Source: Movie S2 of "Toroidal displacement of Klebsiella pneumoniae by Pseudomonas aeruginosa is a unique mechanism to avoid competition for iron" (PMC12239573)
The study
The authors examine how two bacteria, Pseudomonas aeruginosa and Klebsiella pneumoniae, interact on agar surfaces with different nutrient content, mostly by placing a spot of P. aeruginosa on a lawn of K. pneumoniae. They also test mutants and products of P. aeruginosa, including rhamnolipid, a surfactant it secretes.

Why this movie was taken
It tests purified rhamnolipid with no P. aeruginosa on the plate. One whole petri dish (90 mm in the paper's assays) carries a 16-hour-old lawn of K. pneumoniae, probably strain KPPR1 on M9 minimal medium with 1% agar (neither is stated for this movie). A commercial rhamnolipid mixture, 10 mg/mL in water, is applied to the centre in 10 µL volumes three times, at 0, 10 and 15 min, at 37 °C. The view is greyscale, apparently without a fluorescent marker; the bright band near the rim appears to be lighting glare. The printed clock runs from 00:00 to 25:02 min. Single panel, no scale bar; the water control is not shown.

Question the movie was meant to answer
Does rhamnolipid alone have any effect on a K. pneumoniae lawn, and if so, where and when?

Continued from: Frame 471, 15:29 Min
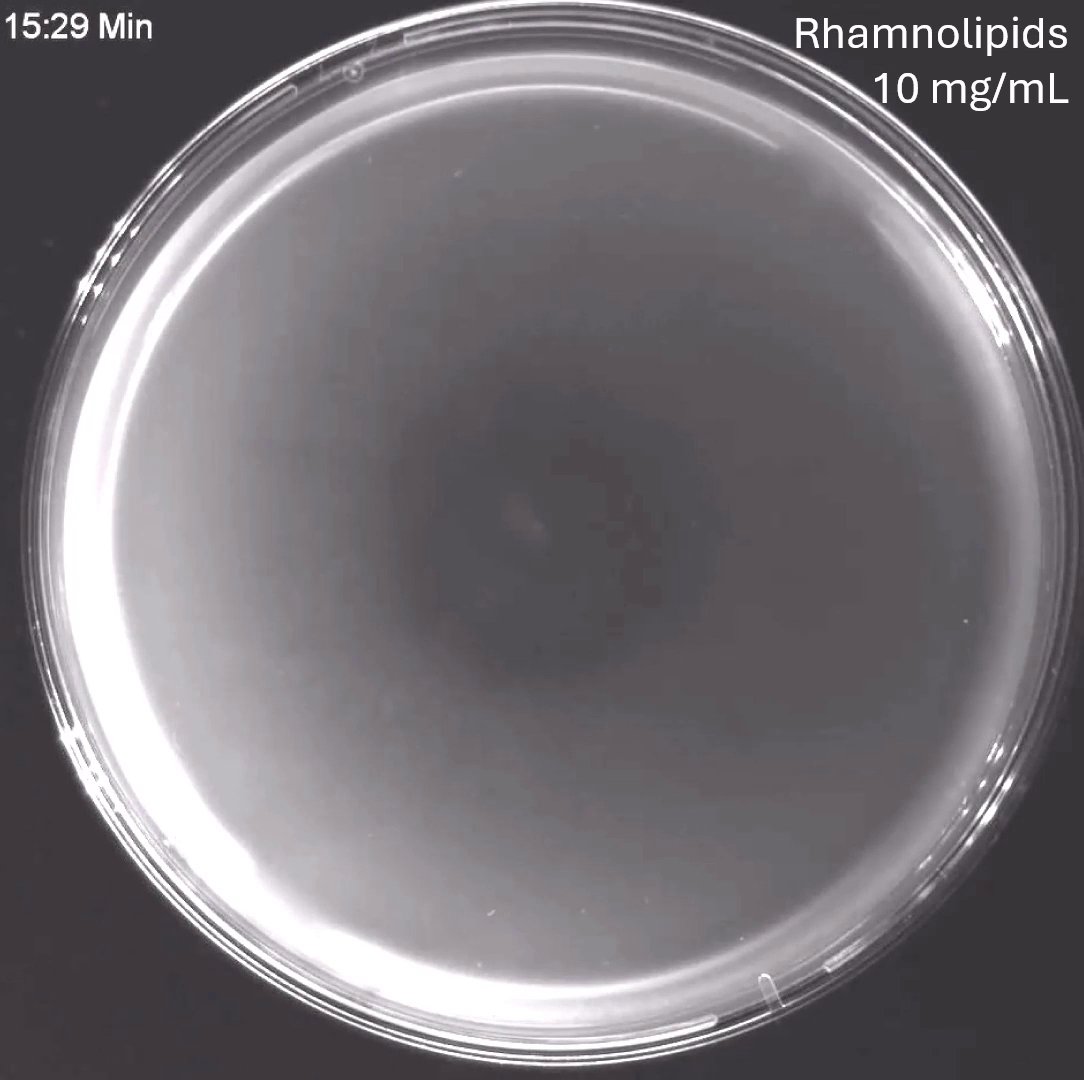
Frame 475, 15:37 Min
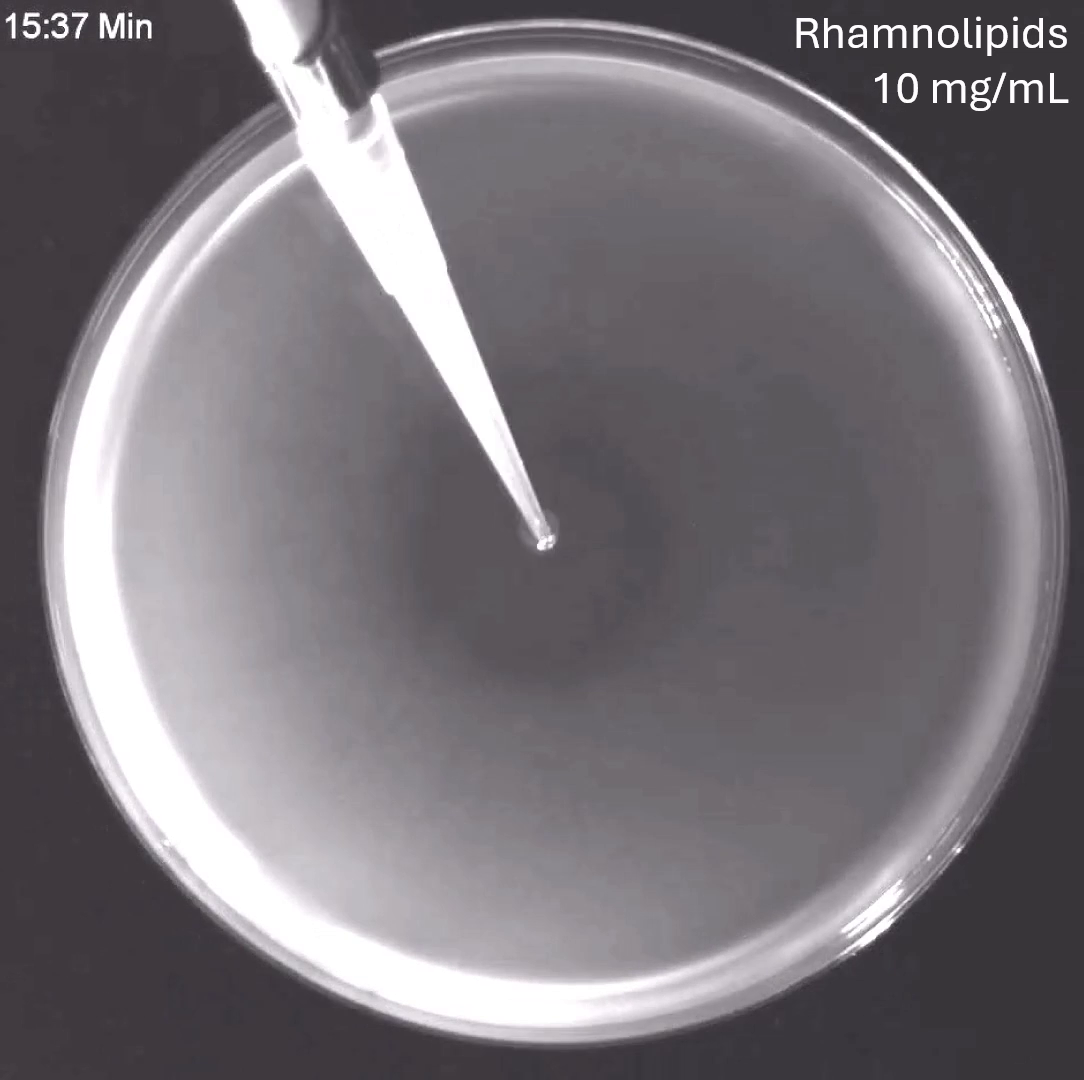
The treated *Klebsiella* zone is unchanged as the third rhamnolipid dose arrives. The lid is off, and a bead of liquid sits at the pipette tip over the centre of the zone, either still hanging or just touching the surface. No fresh fingers, ridge or shift in the margin accompany it, and the zone remains about 26 to 27 mm across, by my estimate. The outer lawn stays continuous, so nothing here is yet a response to this dose.

With the lid off, the zone's centre looks slightly paler than a band near its margin. That could mean some cells or debris remain in the middle, but the lighting has just shifted, so I would not rely on it. The pale smear near the centre brightened with the light at 15:32, so it is probably a reflection, although the tip now hides its position.

The second dose moved little, so if residual surfactant or a resistant margin limits spreading, this one should do little too.

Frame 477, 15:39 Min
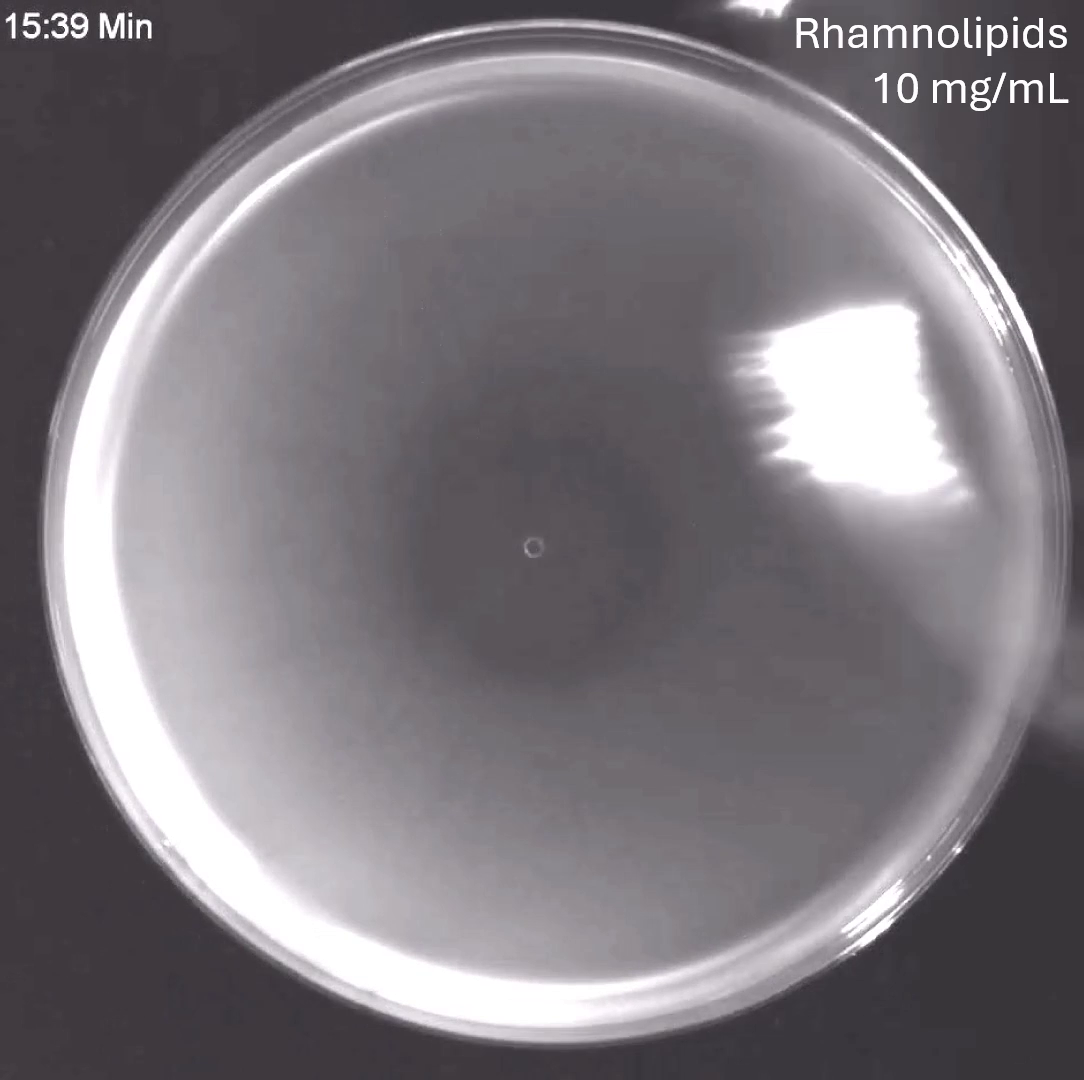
The third rhamnolipid dose has probably just landed on the treated *Klebsiella* zone, without visibly moving more of the lawn in these two seconds. The pipette has left, and a thin ring about 2 mm across, by my estimate, remains close to where its tip was. This is probably a surfactant-stabilised bubble, as after the first two doses. It lies roughly 2 mm from the middle of the zone, toward the better-lit side, so this dose may be slightly nearer that margin.

The ring is too small to hold all 10 µL. If the whole dose was delivered, most of it has probably spread as a thin sheet, as suggested for dose two; the first dose instead left a patch about 6 mm wide. Residual rhamnolipid, or loss of cells and capsule, could make the zone easier to wet.

The dark zone keeps its width and soft margin. The sudden bright patch over the outer lawn is reflected light, probably as the lid returns, not displaced cells. Two seconds is too short to judge lysis or transport.

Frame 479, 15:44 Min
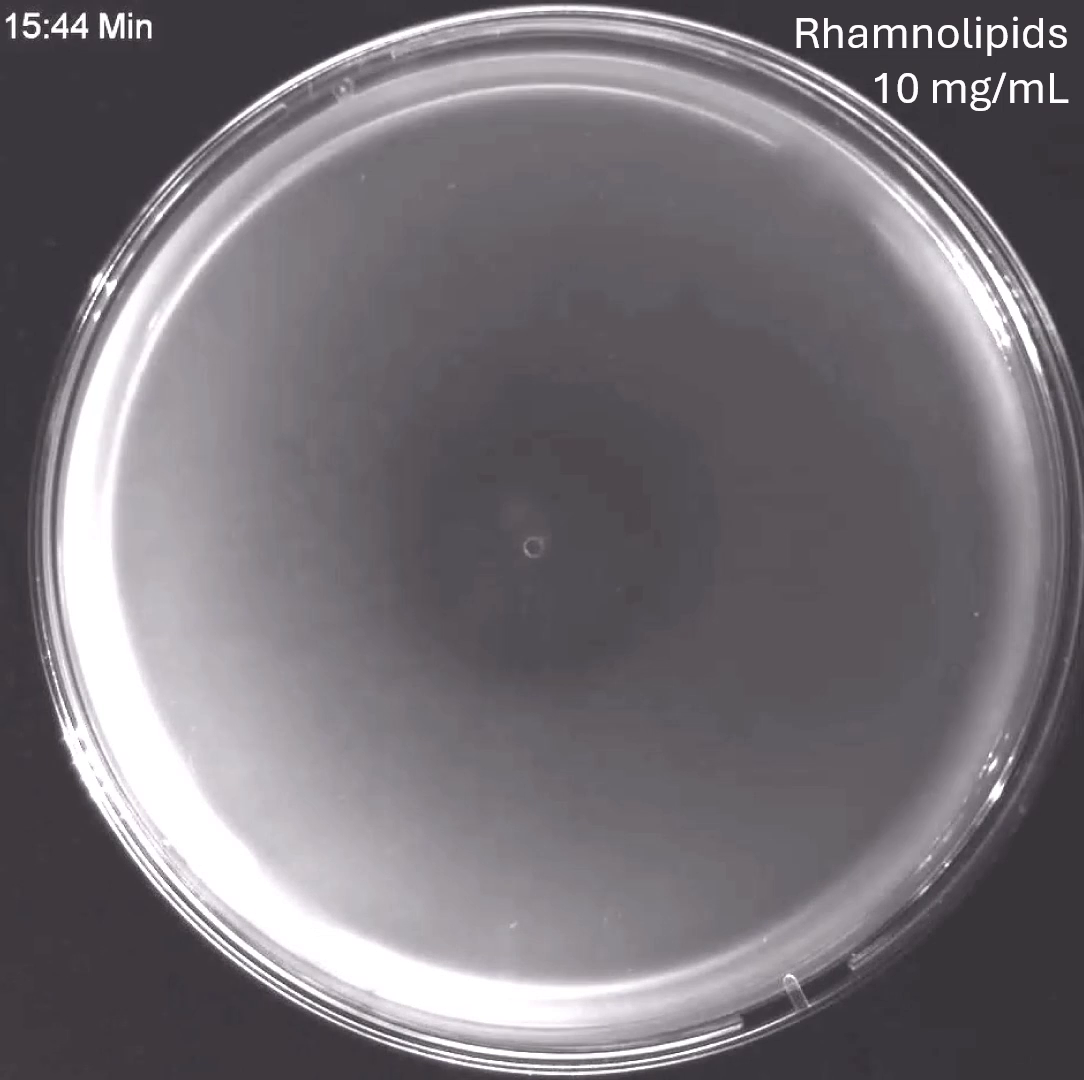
The *Klebsiella* lawn shows no definite response to the third rhamnolipid dose, at most seven seconds after delivery. The dark zone stays about 26 to 27 mm across, by my estimate, with no fingers or pale ridge. Its margin looks slightly wider on the dimmer side, but the lid has just returned and the plate has darkened; a similar widening after dose two did not last. The broad dim area beyond it has no moving front, so it does not show cells thinning across the outer lawn.

The small ring holds its place with the lid off and on, so it sits on the treated surface, as expected for a bubble stabilised by rhamnolipid. The pale smear beside it was absent at 15:39 and returns with the lid, so it is a reflection, not leftover cells.

The first dose also looked inactive this early, so the next half minute is the real test of whether residual surfactant or a resistant margin blocks further spreading.

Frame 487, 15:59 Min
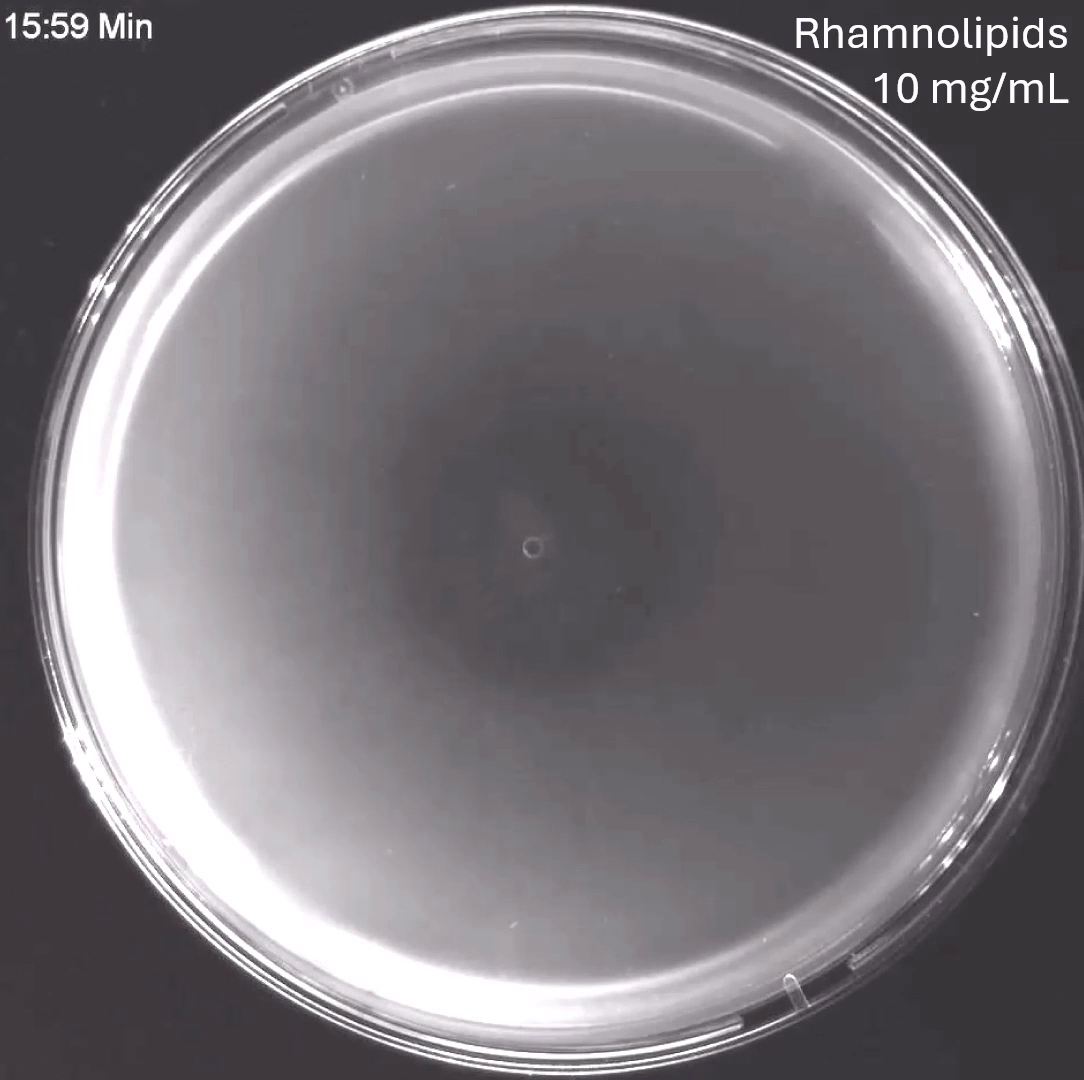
The third rhamnolipid dose has not visibly moved any more of the *Klebsiella* lawn, at most about 22 seconds after it landed. The dark zone stays about 27 to 28 mm across, by my estimate, with no fingers or pale ridge, and the slight widening I questioned at 15:44 has not grown. The outer lawn on the better-lit side brightens a little, smoothly and without a front, so this is lighting and not cells piling up.

The bubble keeps its size and place, so rhamnolipid probably still coats the liquid there and no strong flow is carrying it outward. The first dose had already sent out fingers at this delay, so a comparable rapid burst is not occurring. That fits a surface already low in tension, where a new drop creates little pull, but a resistant capsule-rich margin would look the same. A slower response remains possible. Lysis, if any, is not visibly extending the zone.

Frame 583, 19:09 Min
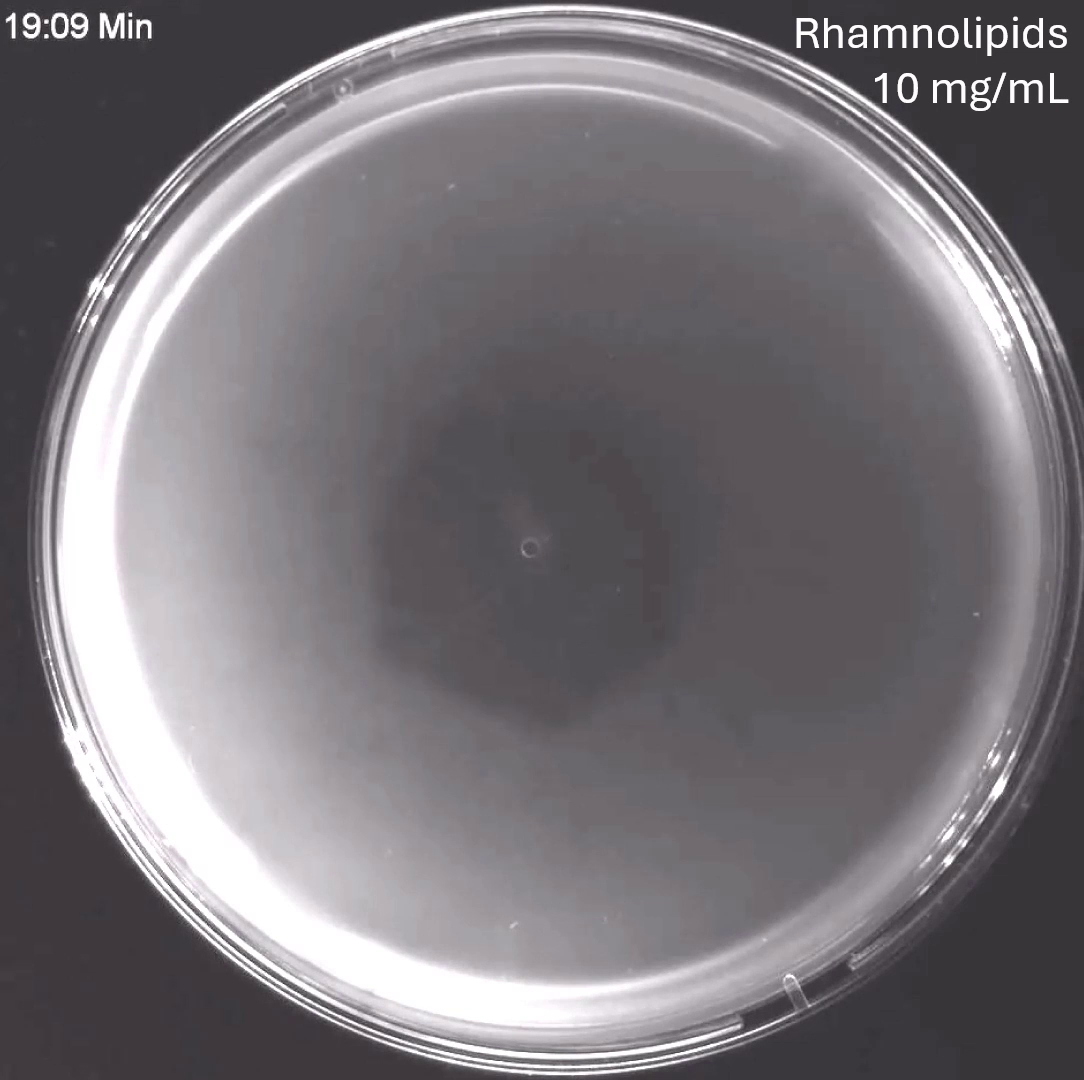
The treated zone is spreading further into the *Klebsiella* lawn after the third rhamnolipid dose, mainly toward the better-lit side, but far more slowly than after the first. Dark spots appear on that margin by 16:32 and join into a thin rim by about 17:00. Most of the rim has then advanced less than 1 mm, by my estimate; it goes on to about 2.5 mm by 19:09, farther at the lobes, leaving a sharp, angular edge and a zone about 30 to 31 mm on its longest axis.

This pace, near 1 mm per minute, is roughly twenty times slower than the first fingers. It still exceeds growth, and diffusion alone would probably add about half a millimetre, so weak surface-tension-driven flow or drainage probably helps, with lysis possible behind it. My suggestion that supply does not limit spreading was therefore premature.

The drop's bubble lies about 2 mm off-centre toward the side that advances, so uneven placement may explain the lopsidedness. A slight tilt, or a weak point in the capsule-rich margin, could add to it. No clear pale ridge shows where displaced cells went, and the bubble stays almost in place, so there is no strong flow at the centre.

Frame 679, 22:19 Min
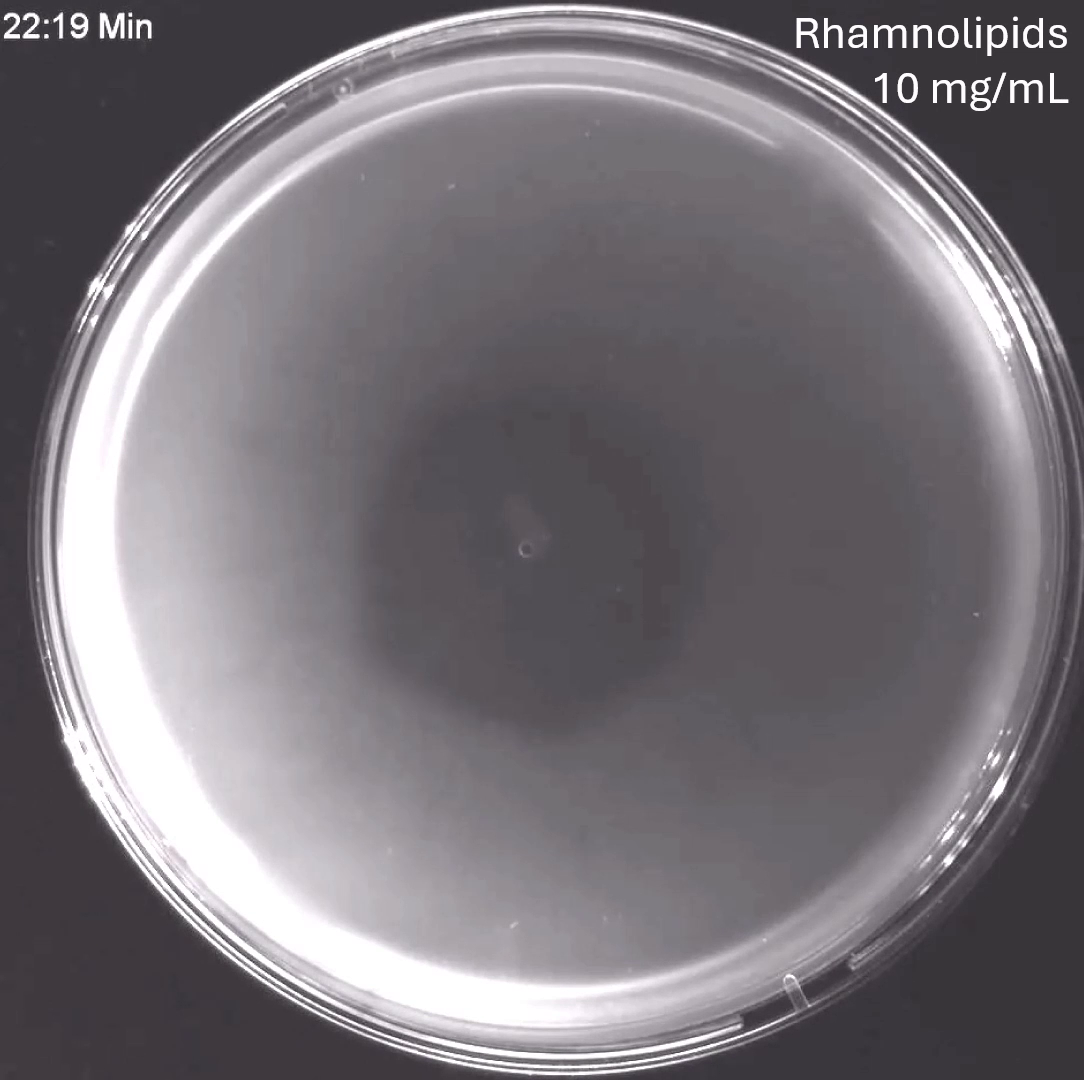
The treated zone is still creeping into the *Klebsiella* lawn, now more slowly, and rounding off much as it did in the minutes after the first dose. Its margin advances about 1 mm on the better-lit side over three minutes, by my estimate, roughly half or less of the pace before 19:09. There are no new fingers, and the sharp corners left by the lobes soften into a rounder outline. The edge may also widen on the dimmer side, but it is too faint there to be sure.

The surface-tension gradient has probably weakened again, leaving slow drainage or film flow. Diffusion could contribute, though alone it would probably add only about half a millimetre. Either could bring rhamnolipid to cells between the lobes and loosen or lyse them.

The bubble shrinks slightly and drifts less than half a millimetre toward the better-lit side, hinting at weak drainage that way and fitting a slight tilt. The zone does not refill, no clear pale ridge forms, and the lawn farther out looks intact, so the visible effect remains local.

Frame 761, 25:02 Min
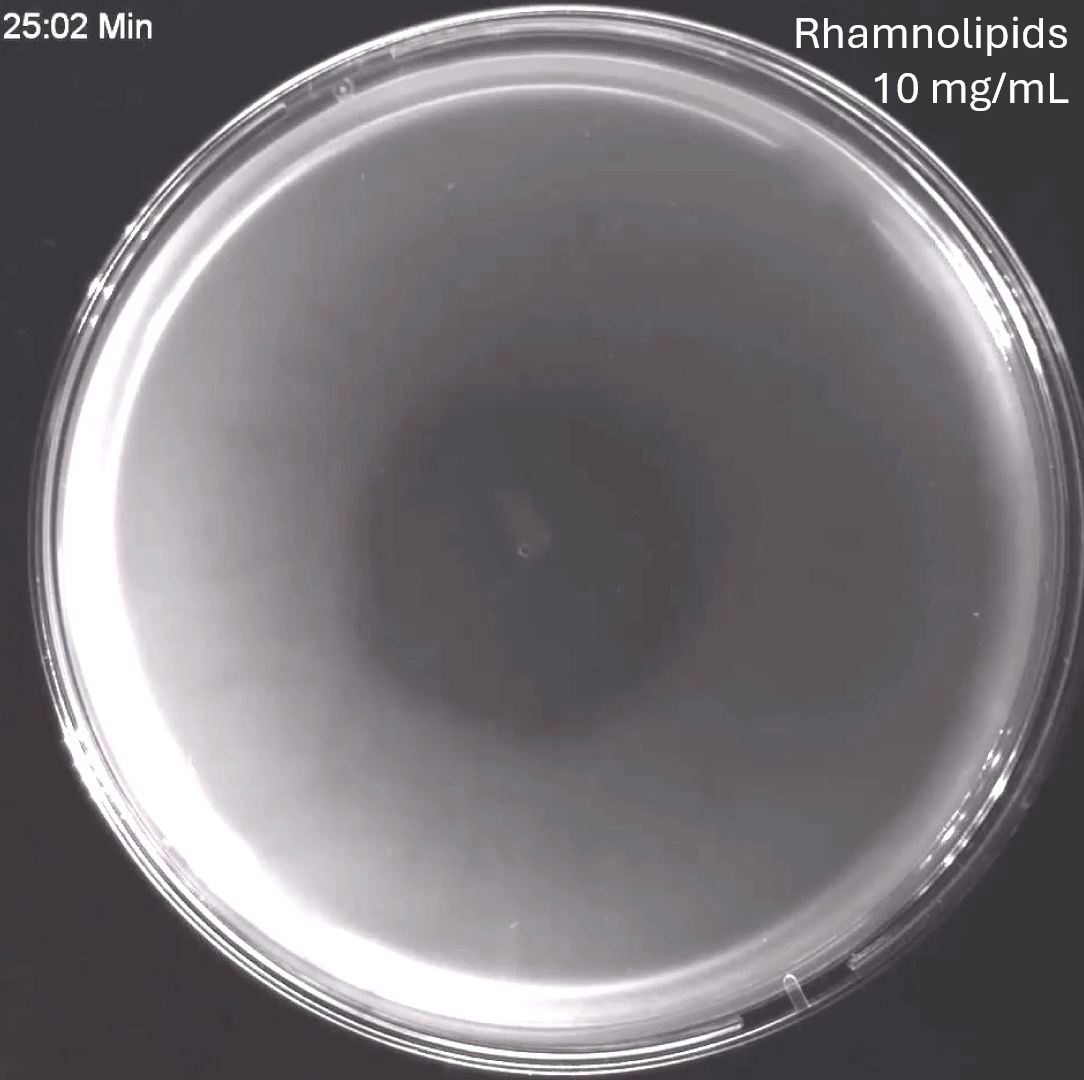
The treated zone is still creeping slowly into the *Klebsiella* lawn, without any fast advance. Its margin gains roughly 1 mm or less on the better-lit side, by my estimate, and the last corners left by the lobes blur into a nearly round outline about 32 mm across. Weak film flow probably continues. Diffusion alone would add perhaps 0.3 to 0.5 mm, so it could account for part of the creep, with rhamnolipid loosening or lysing cells as it reaches them. The bubble hardly moves, so flow at the centre is negligible.

By the end, rhamnolipid without its producer has been followed by a lasting, local thinning or clearing. It opened fast after the first dose, gained little at its margin after the second, and grew slowly and lopsidedly after the third. The speed favours surfactant-driven displacement for the first burst; the later advance is slow enough for seepage and lysis to share in it. No clear pale ridge shows where cells went, so lysis and persistent wetting remain possible. The water control and viable counts would be needed to separate these effects from those of added liquid. The lawn farther out appears intact.

